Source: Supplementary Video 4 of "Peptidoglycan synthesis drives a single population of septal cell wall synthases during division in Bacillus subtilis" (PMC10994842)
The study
The authors track single molecules of the division transpeptidase PBP2B, which crosslinks new septal peptidoglycan, in live B. subtilis, and ask how its motion relates to cell wall synthesis and to the cytoskeletal protein FtsZ.

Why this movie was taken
It is one of two example videos of cells treated with excess penicillin G (20 µg/ml), which binds the catalytic site of PBP2B and prevents transpeptidation. Imaging followed soon after treatment. The cell (strain SH147, HT-PBP2B GFP-FtsZ Δhag; rich medium, 30 °C) stands vertically in an agarose micro-hole, so a single division septum is seen end-on. Only the HaloTag-PBP2B channel is described for the video (561 nm, ring-HiLO), shown in greyscale. HaloTag-PBP2B is labelled sparsely with JFX554 ligand (250 pM) so that single molecules appear as bright spots; the septum outline is not marked. Exposure 500 ms, one frame per second; printed clock 00:00 to 02:28 (min:s). Scale bar 1 µm.

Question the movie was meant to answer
How do labelled PBP2B molecules at the septum behave over time when transpeptidation is blocked?

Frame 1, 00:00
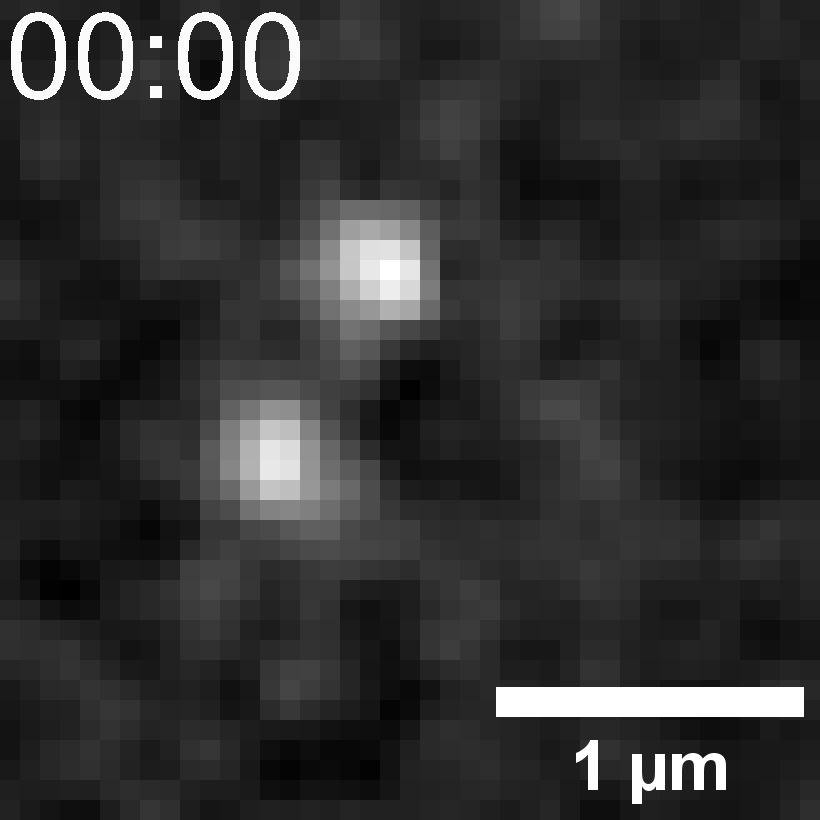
The system is the division machinery of one *B. subtilis* cell, stood on end so that its septum is viewed face-on. PBP2B is anchored in the membrane by a single helix, with its transpeptidase domain outside. There it crosslinks the glycan strands thought to be polymerised by its partner FtsW, building a wall that closes inward. On the cytoplasmic side, treadmilling FtsZ filaments organise the division site. Earlier work showed that septal synthases travel around the ring, leaving open whether synthesis, FtsZ treadmilling or both drive them. Penicillin G tests this by acylating PBP2B's active-site serine: the protein should remain in place but be unable to crosslink. If motion needs catalysis, molecules should stall or let go; if FtsZ carries them, they should keep circling.

At the start, two compact HaloTag-PBP2B spots lie about 0.7 µm apart, plausibly on different parts of one septal ring, though its outline is unmarked. Both stay concentrated through a 500 ms exposure, so these molecules are probably held in the division complex or moving slowly; freely diffusing membrane protein would smear out. Each is probably one molecule or very few, since labelling is sparse and most PBP2B is unseen. One frame cannot yet separate stalled from processive molecules.

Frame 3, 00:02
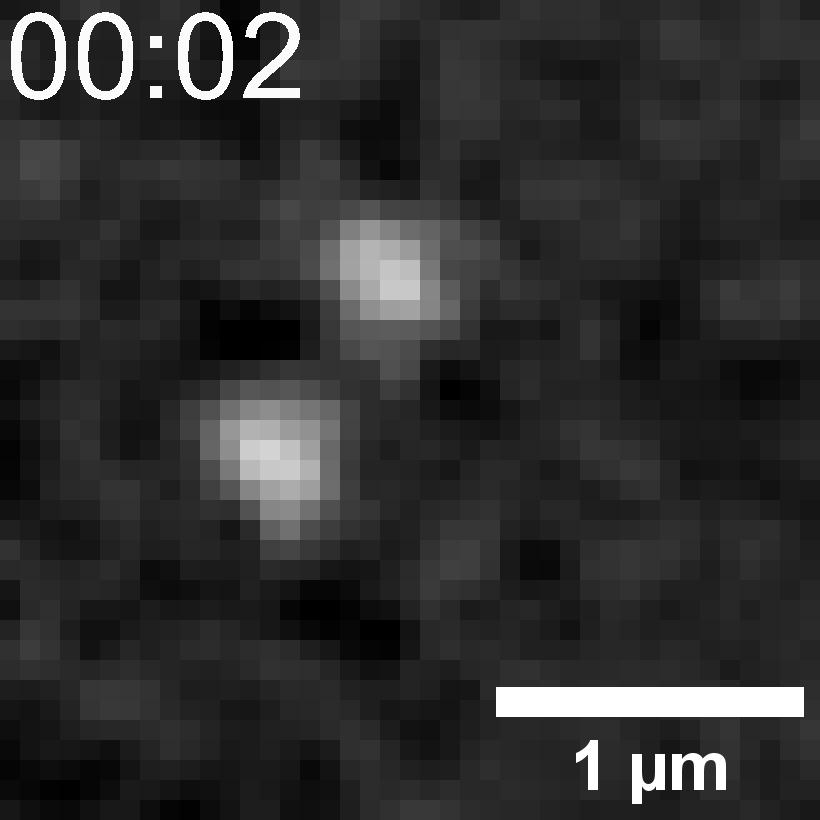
Both PBP2B molecules stay bound over these two seconds: each spot keeps its place to within about one camera pixel (roughly 65 nm), and neither leaves nor is joined by another. This strengthens the earlier view that they are held in the division complex. A membrane protein diffusing freely at about 0.05 µm²/s, a typical order for bacterial membrane proteins, would wander several hundred nanometres in this time. Penicillin-blocked PBP2B therefore need not detach at once, although the acylation state of these two molecules is not visible.

The interval is too short to say whether they have stalled. Septal synthases in untreated *B. subtilis* are reported to move at roughly 10–20 nm/s, so even an active one would advance only 20–40 nm; FtsZ treadmilling, at a few tens of nm/s, would also be hard to detect. The slight dimming and changing spot shape are within single-molecule photon noise, so they are not evidence of movement or unbinding.

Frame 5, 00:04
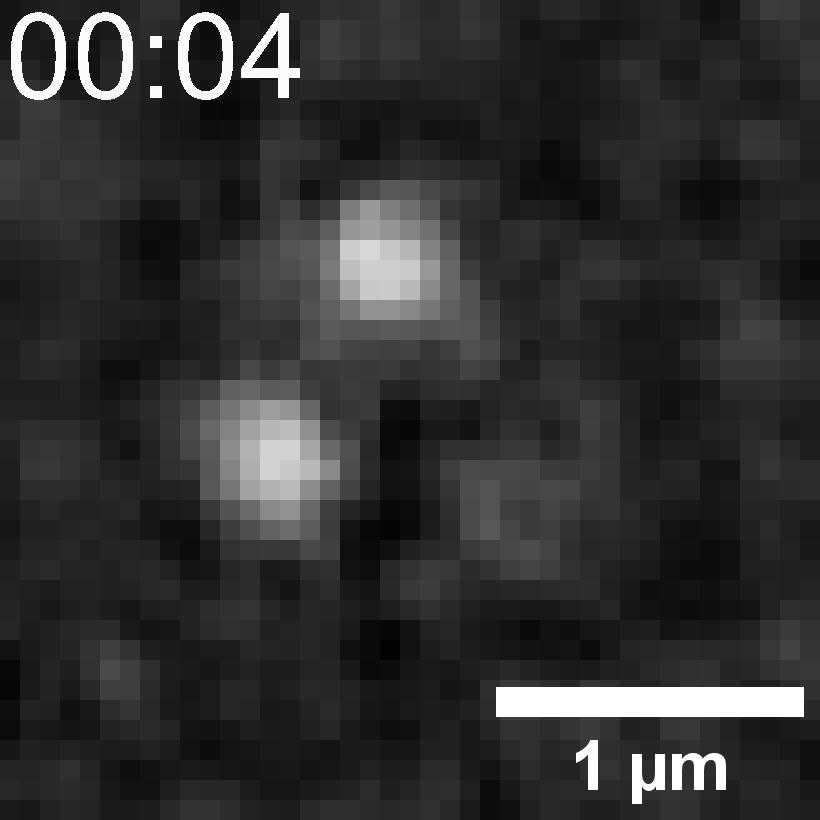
Both PBP2B molecules remain held at the septum. Each stays within about one camera pixel of its place at 00:02, and the shifts in their brightest points reverse or vary from frame to frame instead of building in one direction. Four seconds of confinement makes free diffusion in the membrane still less likely, and suggests that penicillin-blocked PBP2B can stay attached to the division complex, or to the wall it was building, without continuing to crosslink.

The wait is starting to be informative about speed. FtsZ filaments in condensed *B. subtilis* rings treadmill at a median of about 28 nm/s, mostly 20-35 nm/s [PMC8079713], so a molecule carried along would have covered 80-140 nm by now. The lack of a clear net shift weakly disfavours such transport. An active synthase at 10-20 nm/s would have moved only 40-80 nm, so a stall is still unproven.

A faint, diffuse patch at 00:04, away from both molecules, could be a labelled molecule diffusing through, but in a single frame it cannot be told from background.

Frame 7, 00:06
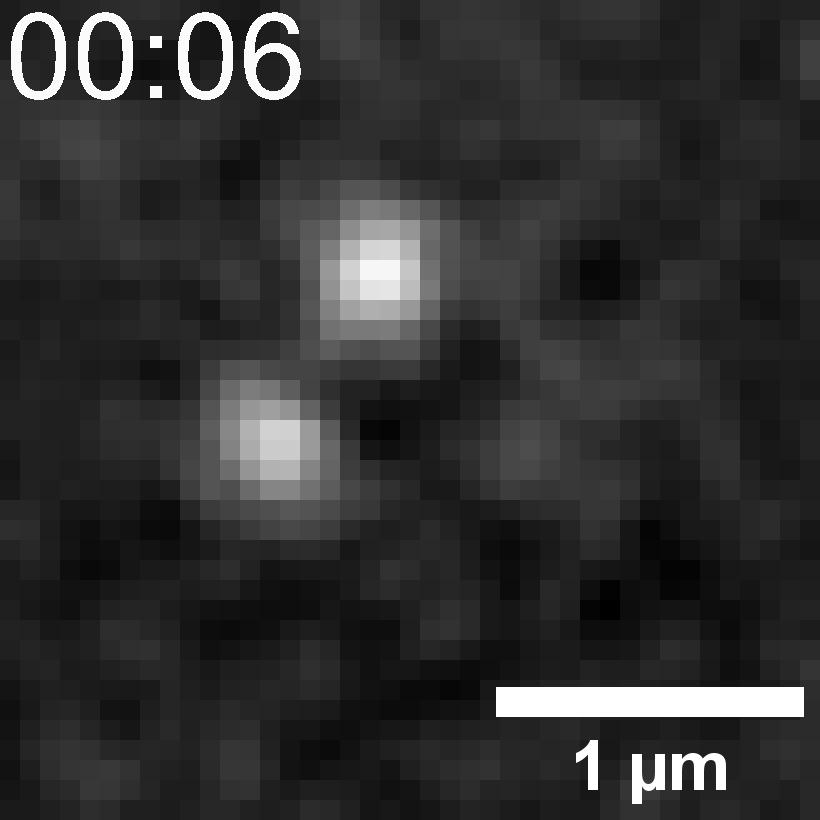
Both PBP2B molecules are still held at the septum and neither has been released, but the dimmer one may have taken a small step. It sits about 50 nm closer to its neighbour than at 00:04. That is less than a camera pixel, yet larger than the 10-15 nm by which either centre usually jitters between frames, while the brighter molecule has hardly moved. Slack in its attachment, a last bit of wall synthesis before the drug bound, or a slight tilt of the cell could each do this, and one step does not show steady travel.

After six seconds, transport with FtsZ at 20-35 nm/s should have produced 120-210 nm of travel, so its absence argues more firmly against these two molecules riding treadmilling filaments. A synthase at 10-20 nm/s would have covered 60-120 nm, which the stepping molecule nearly reaches and the other does not. Arrest of synthesis-driven movement is therefore possible but not shown.

Faint signal away from the two molecules changes place from second to second and never forms a compact spot. Labelled PBP2B diffusing in the membrane could do this, but so could background; it gives no sign of another molecule binding.

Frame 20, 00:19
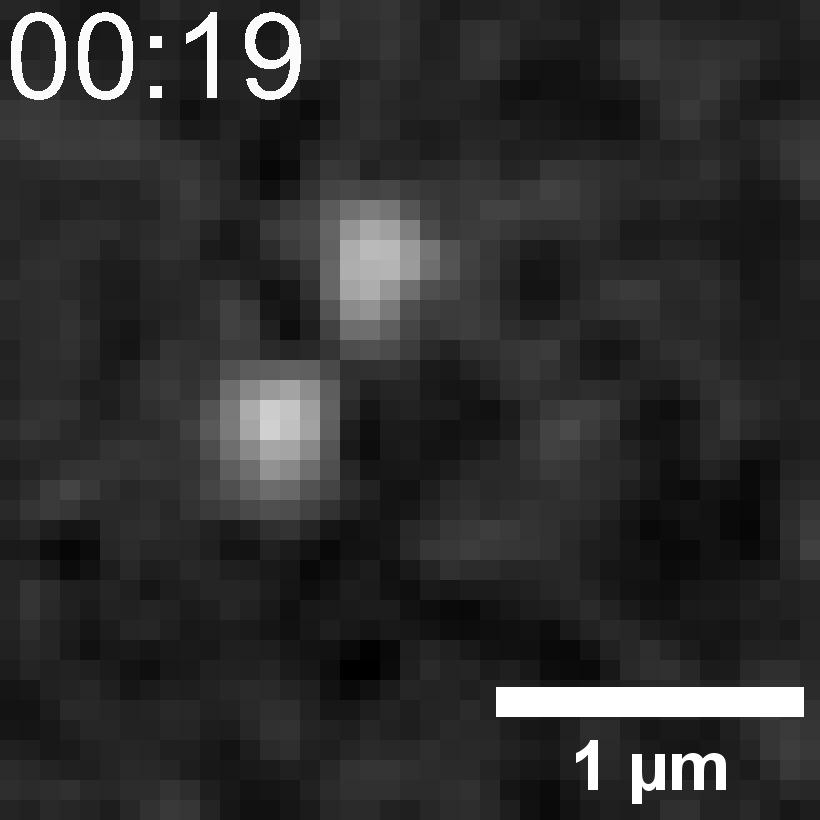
Both PBP2B molecules remain bound at the septum for another 13 seconds, but they do not behave identically. The upper one looks stalled: small shifts go back and forth and leave it within half a camera pixel of its place at 00:06. The lower one has not returned from its earlier shift. It holds there until about 00:18, then shifts again, and now lies about 0.1 µm from its starting point and roughly 65 nm closer to its neighbour. That averages about 5 nm/s and comes in small steps, whereas an active synthase at 10-20 nm/s should have moved 190-380 nm since the start and cargo of treadmilling FtsZ at 20-35 nm/s some 380-670 nm. Neither form of steady transport fits either molecule.

The simplest reading is that acylated PBP2B stays attached to its synthesis complex or the nascent wall but cannot advance without crosslinking. The lower molecule's creep could be slack in that attachment, a slow tilt of the septum, or synthesis running down as the drug binds. FtsZ is not visible here, but in *B. subtilis* it keeps treadmilling for minutes after penicillin G [PMC8079713], so filaments probably move on beneath the held molecules. Some untreated PBP2B may also pause, so two molecules alone cannot prove that the drug caused this.

The molecules exchange rank in brightness, but both fluctuate, with no lasting step that would indicate bleaching or release.

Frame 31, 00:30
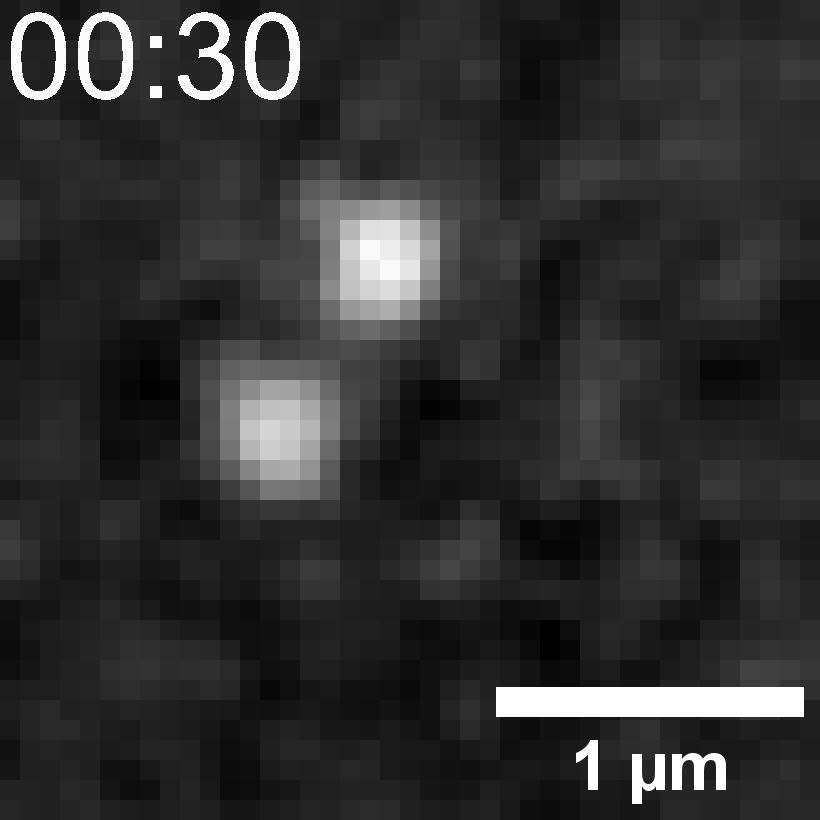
Both PBP2B molecules stay held at the septum through 30 seconds, and the lower one's early creep has stopped. It remains about 0.1 µm from where it began, with a brief elongation and sideways wobble that reverse within a few seconds. The spacing has levelled off at about 0.64 µm, compared with 0.70 µm at the start. Over 30 seconds a synthase moving at 10-20 nm/s should have gone 300-600 nm, and cargo of FtsZ treadmilling at 20-35 nm/s roughly 0.6-1.05 µm. Because the distance between the two molecules changed by only about 60 nm, cell drift is unlikely to be masking travel by either one.

The duration also hints at what holds them. In other work, FtsZ subunits in filaments turn over in about 8 seconds [PMC11473364], so a lasting bond to one subunit would be a poor anchor. Attachment to the synthesis complex or its unfinished wall is more likely, although repeated rebinding is possible.

The upper molecule is brighter now, but both still fluctuate without a lasting step, so there is no sign of bleaching, release or a newly bound molecule.

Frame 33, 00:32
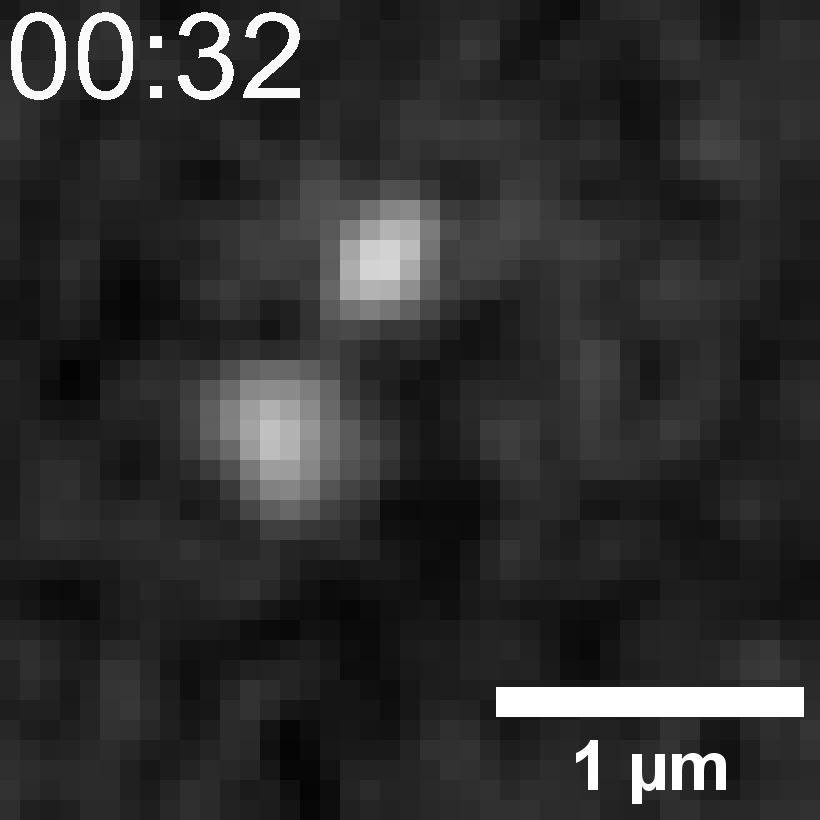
Both PBP2B molecules remain arrested at the septum. Over these two seconds neither centre moves by more than about one camera pixel, and their spacing is essentially unchanged. Two seconds adds little to the test of speed, since an active synthase would advance only 20-40 nm, so the case for a stall still rests on the whole 32 seconds.

The lower molecule's signal becomes dimmer at its peak and spreads over a slightly larger area, with no shift of its centre along the septum. A blocked synthase could wobble on its attachment to unfinished wall, but photon noise, a small change in focus or a dim labelled neighbour passing by would look the same. Earlier elongation of this spot reversed, so this is not evidence that its hold is loosening. The upper molecule also dims but stays compact and well above background, so neither has bleached or let go.

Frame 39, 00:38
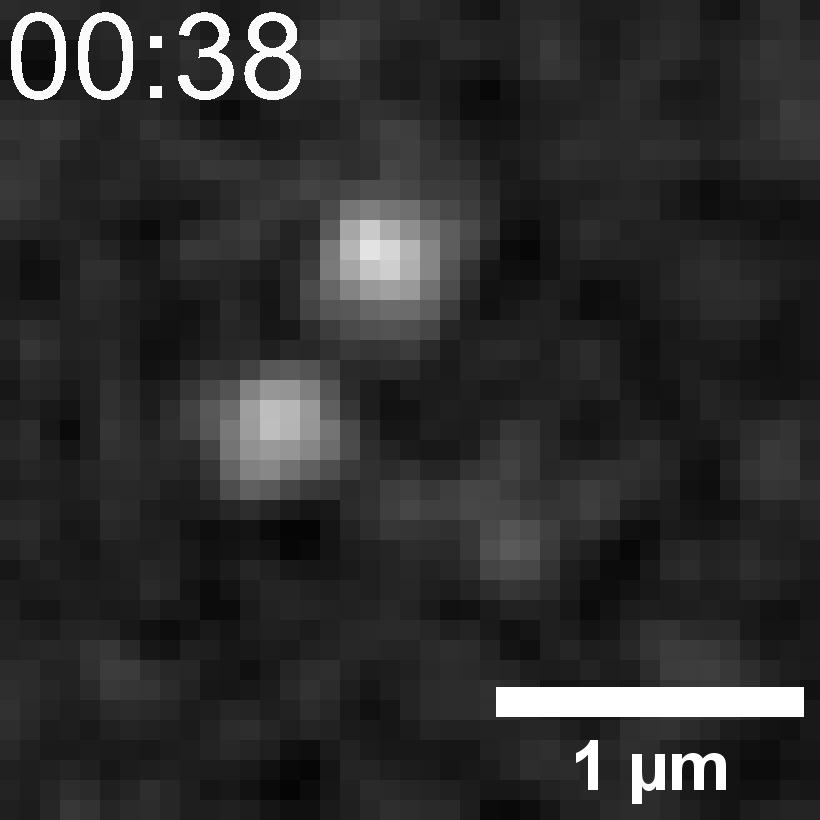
Both PBP2B molecules remain arrested, and the lower one's broadening at 00:32 has reversed: it is compact and brighter by 00:36-00:37 and still within about one camera pixel of its place. Its hold was therefore not loosening. An active synthase would have travelled 380-760 nm by 38 seconds.

A more mobile population may also be showing itself. A dim, elongated patch appears opposite the arrested pair at 00:33, fades over the next seconds, and another appears about 0.6 µm away at 00:37, tightening slightly by 00:38. These patches and the two bound molecules could all lie on one circle about 1 µm across, as expected for the cell's edge or septal ring, which makes labelled PBP2B more plausible than background. If they are one molecule, it covered about 150 nm/s, too fast for synthesis or typical treadmilling and more like diffusion in the membrane. The signal was not continuous, so different molecules, or noise, remain possible, and the patch at 00:38 is not yet a binding event.

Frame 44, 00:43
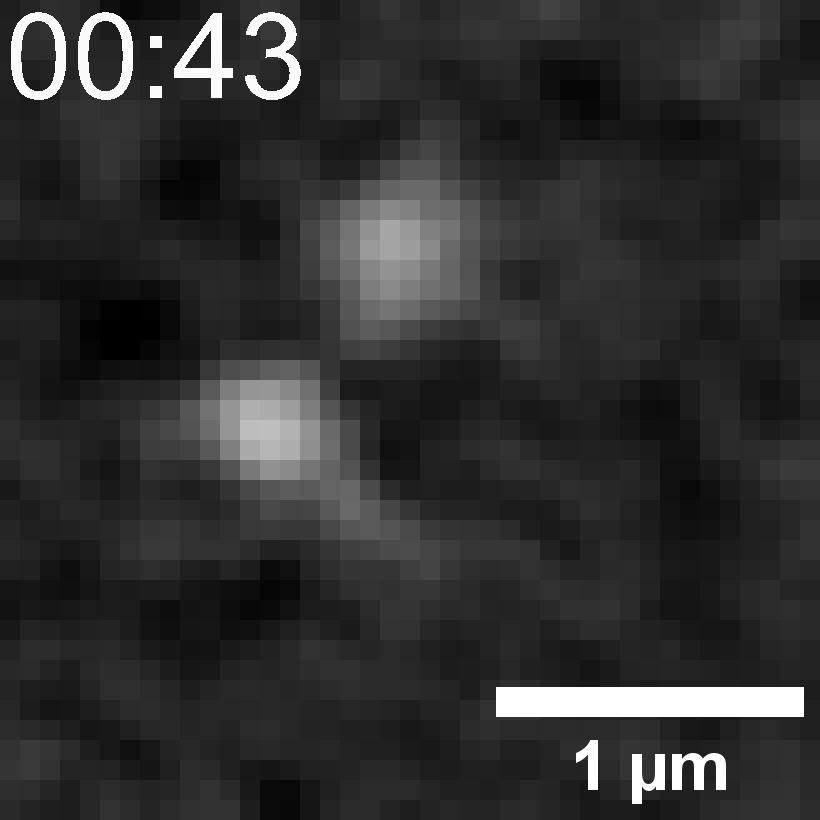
A third, more mobile PBP2B molecule is probably moving through the division site while the original two stay arrested. The dim patch at 00:38 now looks more like a real molecule than noise. Signal persists near the same place until 00:41, compact at 00:40, then lies about 0.2 µm closer to the lower arrested molecule at 00:42. By 00:43 it is a faint streak reaching that neighbour.

If this is one molecule, it paused briefly and then covered roughly 0.4 µm in two seconds, about 200 nm/s. That exceeds the rates of synthesis and typical FtsZ treadmilling, and the smear fits movement within one exposure. Diffusion in the membrane after brief confinement is the likeliest reading, although the directed-looking path is short and a second molecule could contribute to the streak.

Both arrested molecules remain within about one camera pixel of their 00:38 positions. Their dimming and broadening do not show release: the lower one dims at 00:42 and partly recovers, while the upper one is dimmer but still present.

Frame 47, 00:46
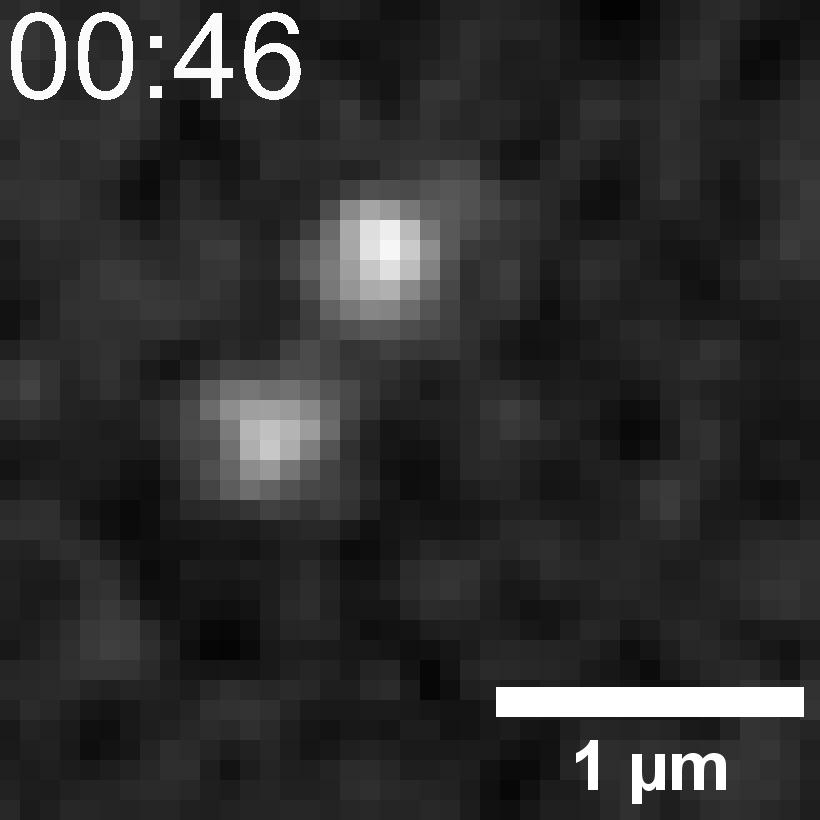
The mobile PBP2B molecule probably did not settle at the septum, while the two arrested molecules held on. Its streak at 00:43 shrinks to a faint patch about 0.4 µm from the lower arrested molecule at 00:44, and no distinct signal is left there by 00:45. The apparent run toward that neighbour therefore did not continue, which weakens any reading of directed travel and suits brief confinement followed by diffusion. It may have diffused fast enough to blur away or left the focal plane, but bleaching would look the same. The lower molecule dims at 00:45 rather than gaining lasting signal, so there is no sign that the mobile one joined it.

Both original molecules stay within about one camera pixel of their places, still roughly 0.7 µm apart, when an active synthase would have travelled 460-920 nm since the start. The upper molecule brightens and becomes more compact, showing that its dimming at 00:43 was not release; a fluctuation explains this more simply than a new arrival.

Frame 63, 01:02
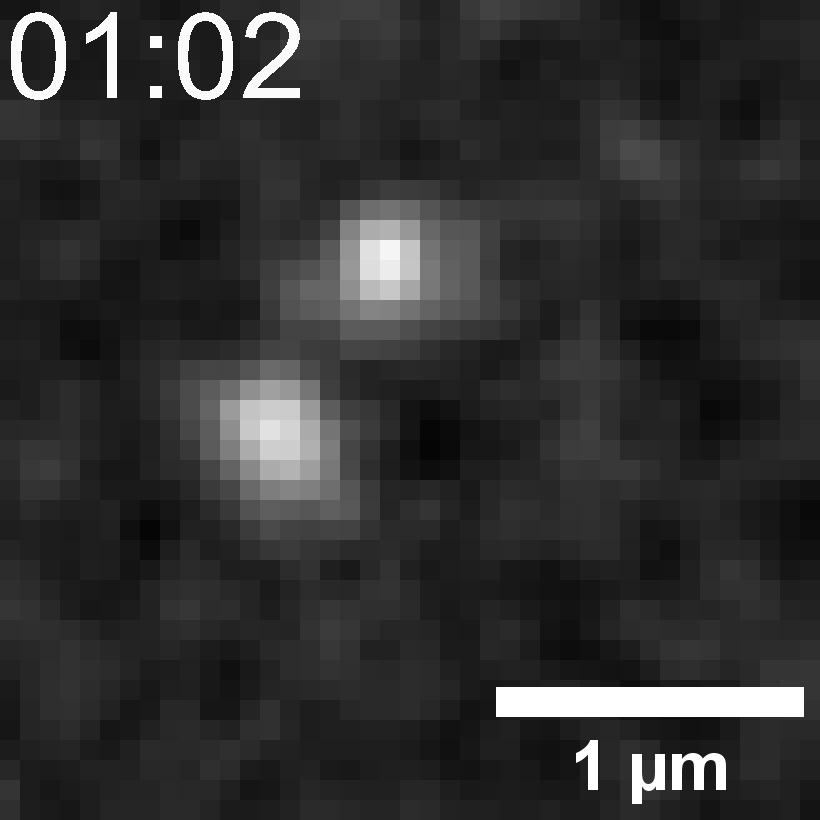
Both PBP2B molecules have now been arrested for about a minute. They remain within about one camera pixel of their places at 00:46 and still lie about 0.7 µm apart. An active synthase should have travelled 0.6-1.2 µm since the start, and cargo of FtsZ treadmilling at 20-35 nm/s roughly 1.2-2.2 µm, yet neither molecule makes a sustained excursion. This long hold fits acylated PBP2B staying in its synthesis complex or against unfinished wall, although the images cannot show which. Any FtsZ treadmilling beneath is not carrying these two along.

The lower molecule brightens and becomes compact by 00:57-00:59, then broadens again; the dim skirt around the upper one also varies. With no lasting step, these changes do not show bleaching, release or a new arrival.

Faint patches elsewhere, including one at 01:02 about 0.9 µm from the upper molecule, do not persist in one place. Diffusing PBP2B could produce them, but so could background, so they do not strengthen the case for the mobile molecule proposed earlier.

